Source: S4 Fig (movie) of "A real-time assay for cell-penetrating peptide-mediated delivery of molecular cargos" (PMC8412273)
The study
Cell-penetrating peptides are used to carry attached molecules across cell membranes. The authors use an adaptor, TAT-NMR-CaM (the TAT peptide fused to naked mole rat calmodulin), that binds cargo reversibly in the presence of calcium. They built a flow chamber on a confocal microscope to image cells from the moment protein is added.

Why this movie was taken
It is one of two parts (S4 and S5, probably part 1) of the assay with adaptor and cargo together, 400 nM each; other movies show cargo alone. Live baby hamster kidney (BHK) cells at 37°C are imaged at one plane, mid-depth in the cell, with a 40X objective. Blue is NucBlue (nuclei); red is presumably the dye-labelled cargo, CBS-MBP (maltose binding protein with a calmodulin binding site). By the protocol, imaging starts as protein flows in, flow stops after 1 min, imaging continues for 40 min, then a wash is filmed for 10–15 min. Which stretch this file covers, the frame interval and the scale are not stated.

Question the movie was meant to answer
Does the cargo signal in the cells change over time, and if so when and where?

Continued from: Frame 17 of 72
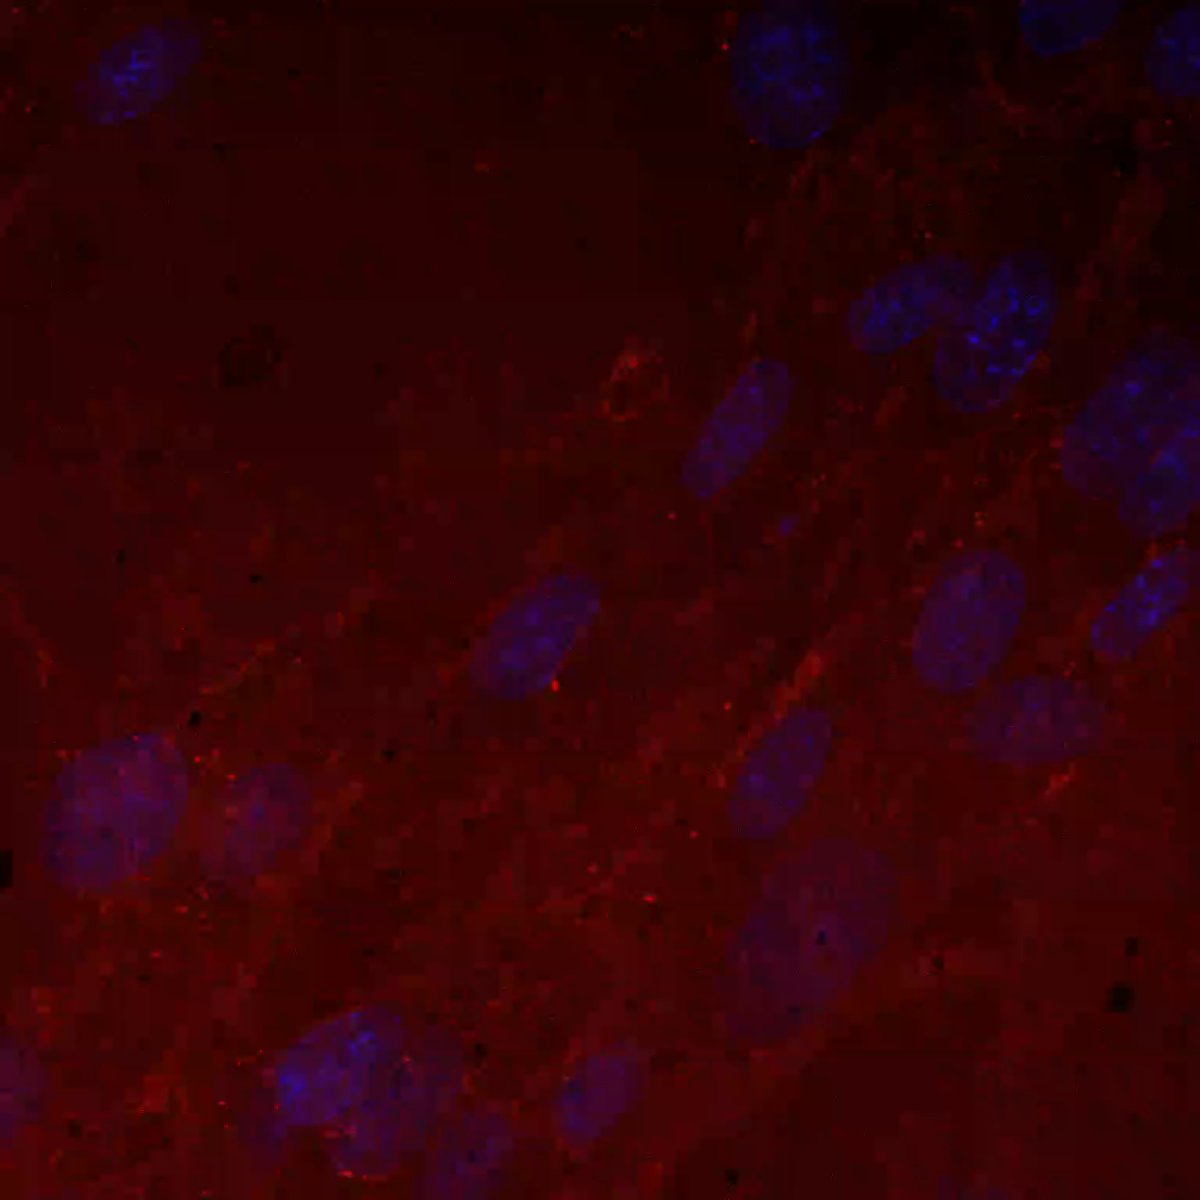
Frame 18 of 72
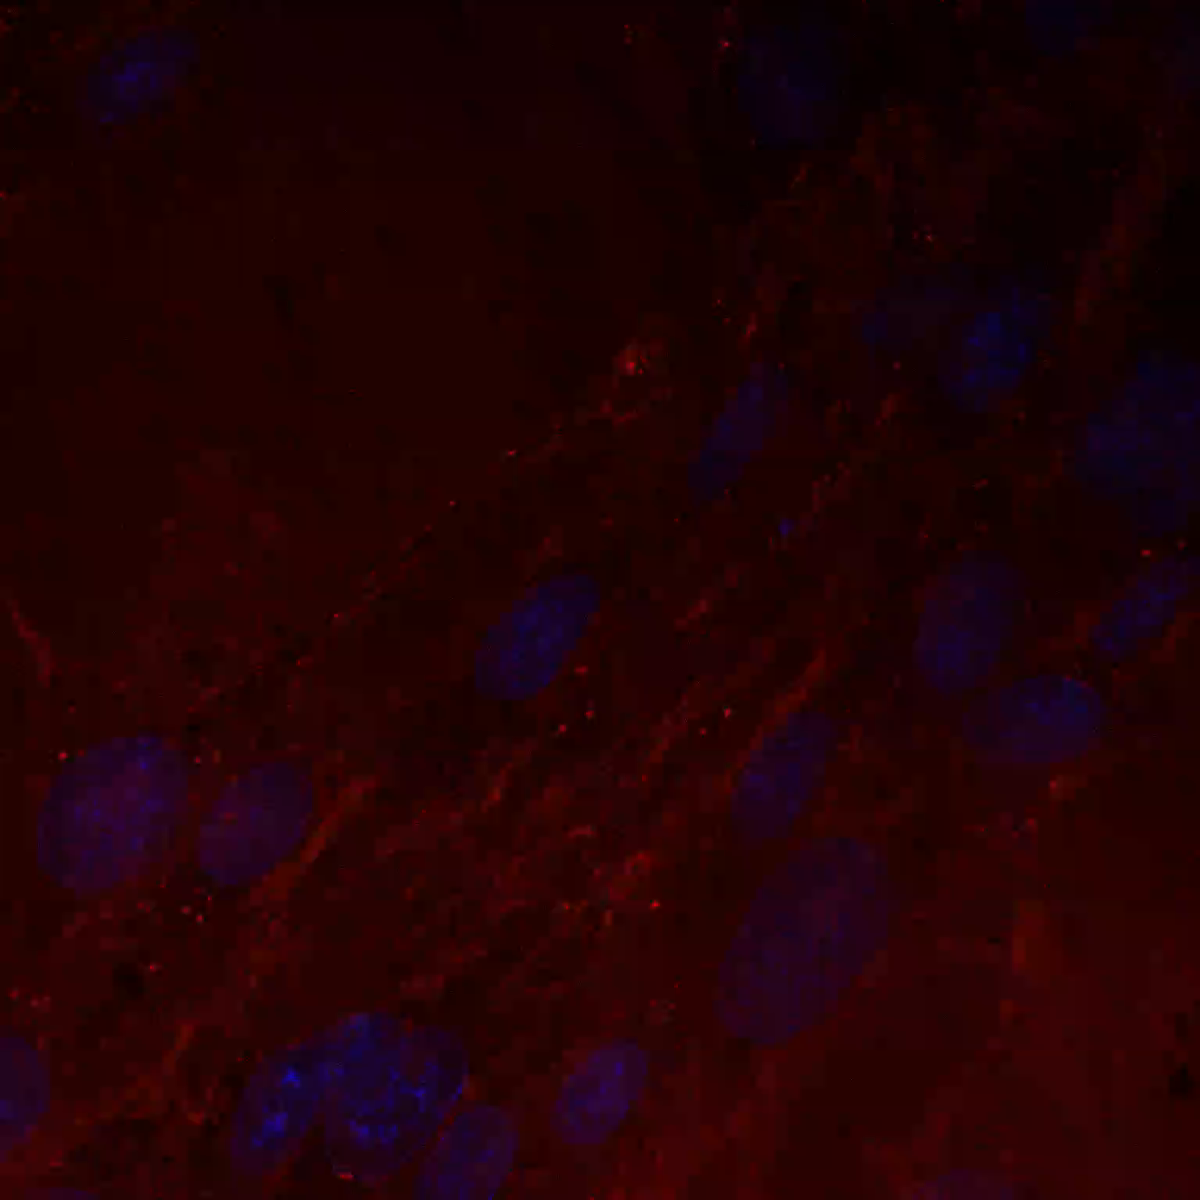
The cells are probably being sampled at a different height again, and the fall in haze need not mean that cargo left them. NucBlue fades strongly in the top and upper-right nuclei just as it recovers in the lower-left cluster, so the sheet has tilted or shifted back. The haze thins by about a third across cells and cell-free space together, and the border streaks reappear at their old places, still carrying cargo.

The haze and the focus change coincide here, so movement of the chamber or sample may alter both, although the light reaching the detector could change on its own.

The reddish veil over most nuclei weakens along with the haze. Cargo truly retained in nuclei would be unlikely to drop so fast, which favours light from outside the section over nuclear entry. A few puncta stand out near the central nucleus, but with the plane moving they cannot be counted as new endosomes. The dark ring has gone, supporting drifting debris.

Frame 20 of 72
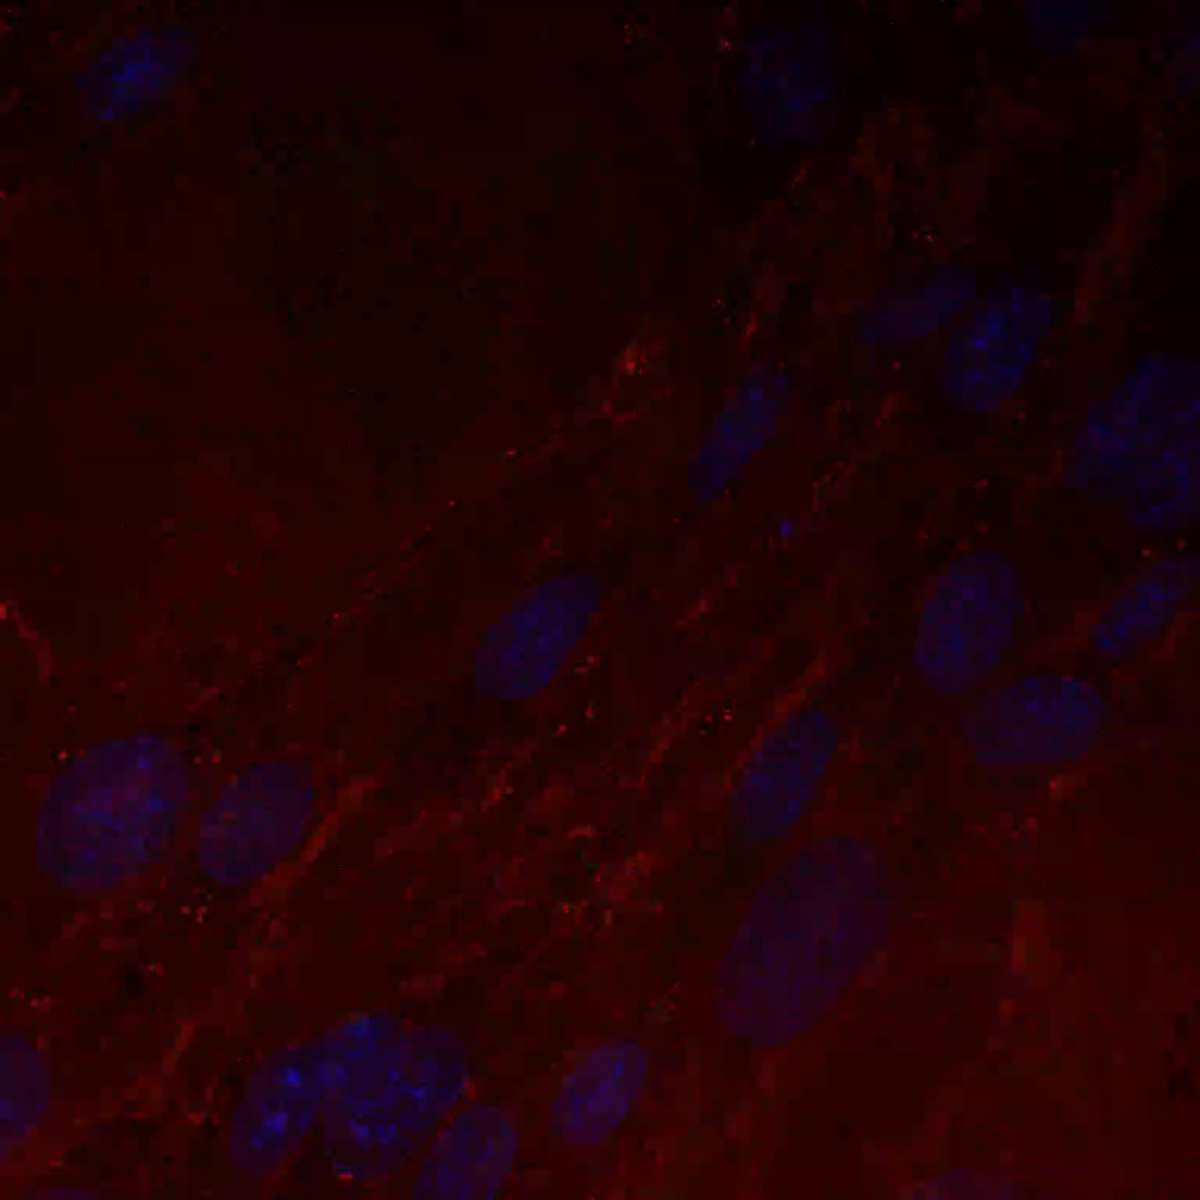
The cells keep their cargo pattern with no lasting gain while the haze eases a little. Between frames 18 and 20 it falls slightly over the cell-free space but hardly changes over the sheet, and persists toward the lower right. The sharp, blocky margin of the darker area is a compression effect, so its outline should not be read as a cell or a fluid front.

NucBlue recovers in the upper nuclei at frame 19 and dims again at frame 20, while the haze hardly follows. The two are therefore at least partly independent, and focus alone does not set the haze.

The cells' border streaks and the beaded line along the cell margin hold their positions, as expected of cargo bound to stable surface structures or matrix. Individual puncta near nuclei fade or shift without building up, compatible with vesicle movement or small focus changes. The faint veil over the left-hand nuclei does not strengthen, so cytosolic or nuclear delivery remains unshown.

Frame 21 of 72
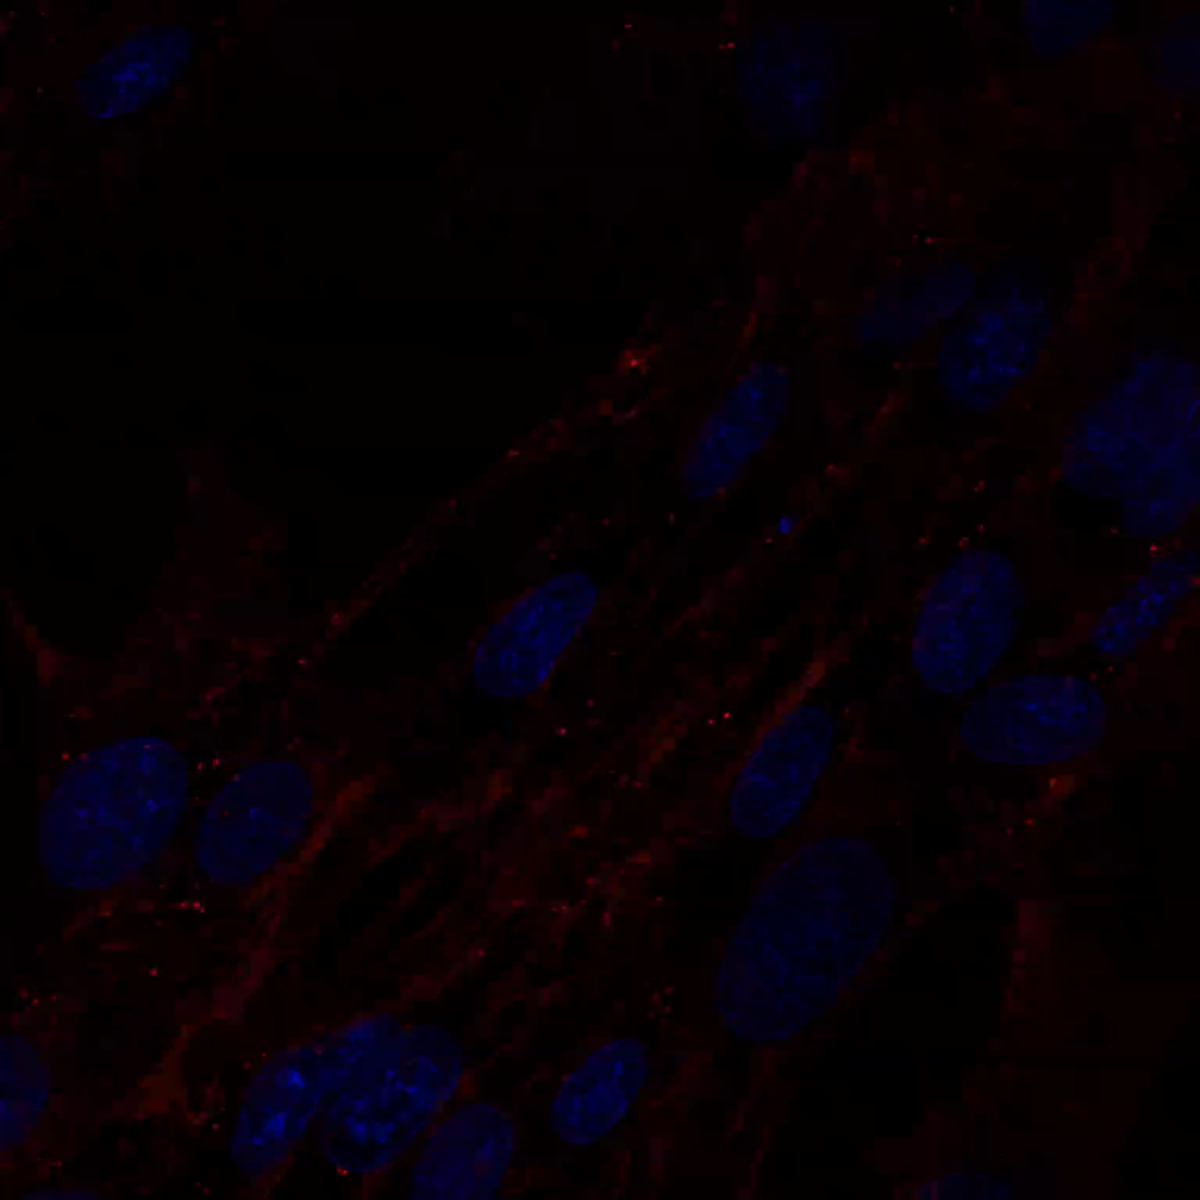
The cells come out of the haze still carrying their cargo: border streaks and perinuclear puncta are where they were before it. Within one frame the added light collapses over cells and cell-free space alike, far too fast and evenly for endocytosis. Because that light was much brighter than the labelled medium and did not spare the cells, its end is better read as a stray-light or detection change than as removal of dissolved cargo.

The medium itself is now somewhat dimmer than before the haze, by roughly a third, so some free labelled protein may have been exchanged, as a wash would do, although compression makes so faint a level uncertain. Streaks look softer too, but this stretch is coarsely compressed, so real loss of bound cargo cannot be judged.

The veil over the nuclei vanishes with the haze, including over the left-hand pair and the largest nucleus, leaving nuclei no brighter than the medium. This strongly favours out-of-section light over nuclear entry.

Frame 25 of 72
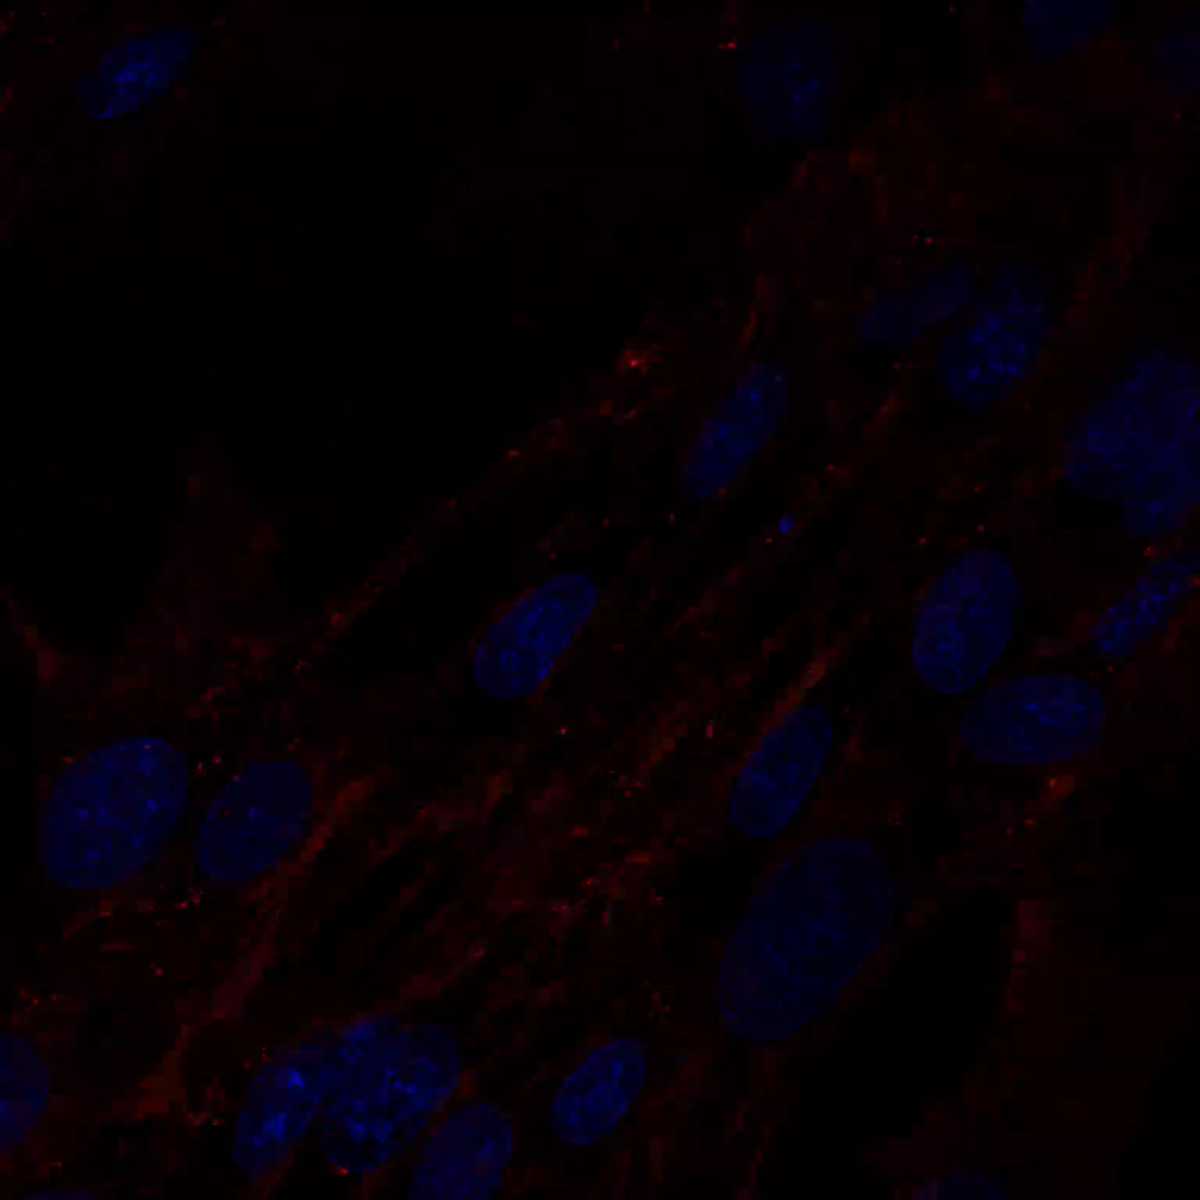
The cells hold their cargo almost unchanged through a quiet stretch, and the medium around them stays dim, so the haze's collapse at frame 21 was no brief swing. These five frames are nearly identical, partly because coarse compression carries detail over from one to the next. A dim medium with cargo still on the cells is what a wash should leave, though so faint a level does not prove that exchange is complete.

The border streaks and the bright spot on the cell margin keep their places and brightness, as expected of firmly bound cargo. Puncta by the left-hand paired nuclei persist as a group, while the row below them changes shape and one spot beneath it brightens and then fades. This fits vesicles, probably endosomes or lysosomes, moving in and out of the thin section rather than a growing population. Nuclei and cytoplasm gain no diffuse cargo signal, so delayed release into the cytosol is not visible here.

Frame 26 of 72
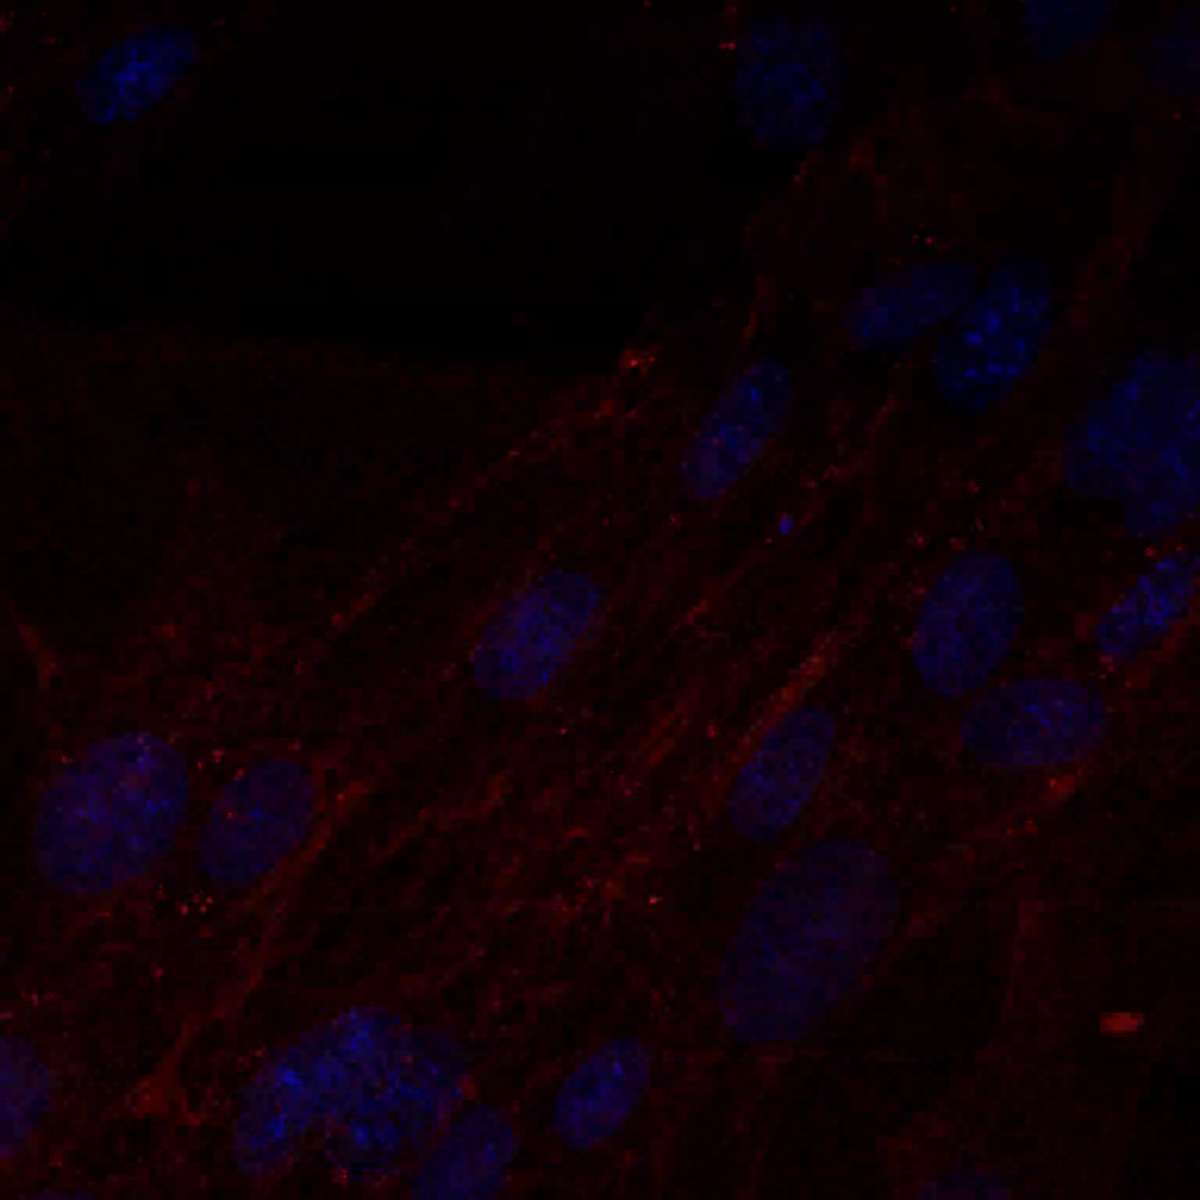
The cells show no new uptake as a weaker veil of light returns over them. Within one frame the cargo channel rises over the sheet and part of the cell-free space, over nuclei about as much as over the cytoplasm beside them, and far above the level of labelled medium during incubation. That again points to light from outside the section rather than protein returning to the medium. It stops at a nearly straight margin across the cell-free space, as if it rose partway through a scan, though compression could also draw such an edge.

NucBlue brightens in several upper-right nuclei, so a slight shift or tilt, perhaps from renewed flow or handling, accompanies it.

The cells' border streaks and perinuclear puncta stay put without clear multiplication. The veil returns over nuclei together with the haze, so it is not evidence of nuclear entry. A new bright dash at the lower right is probably drifting debris.

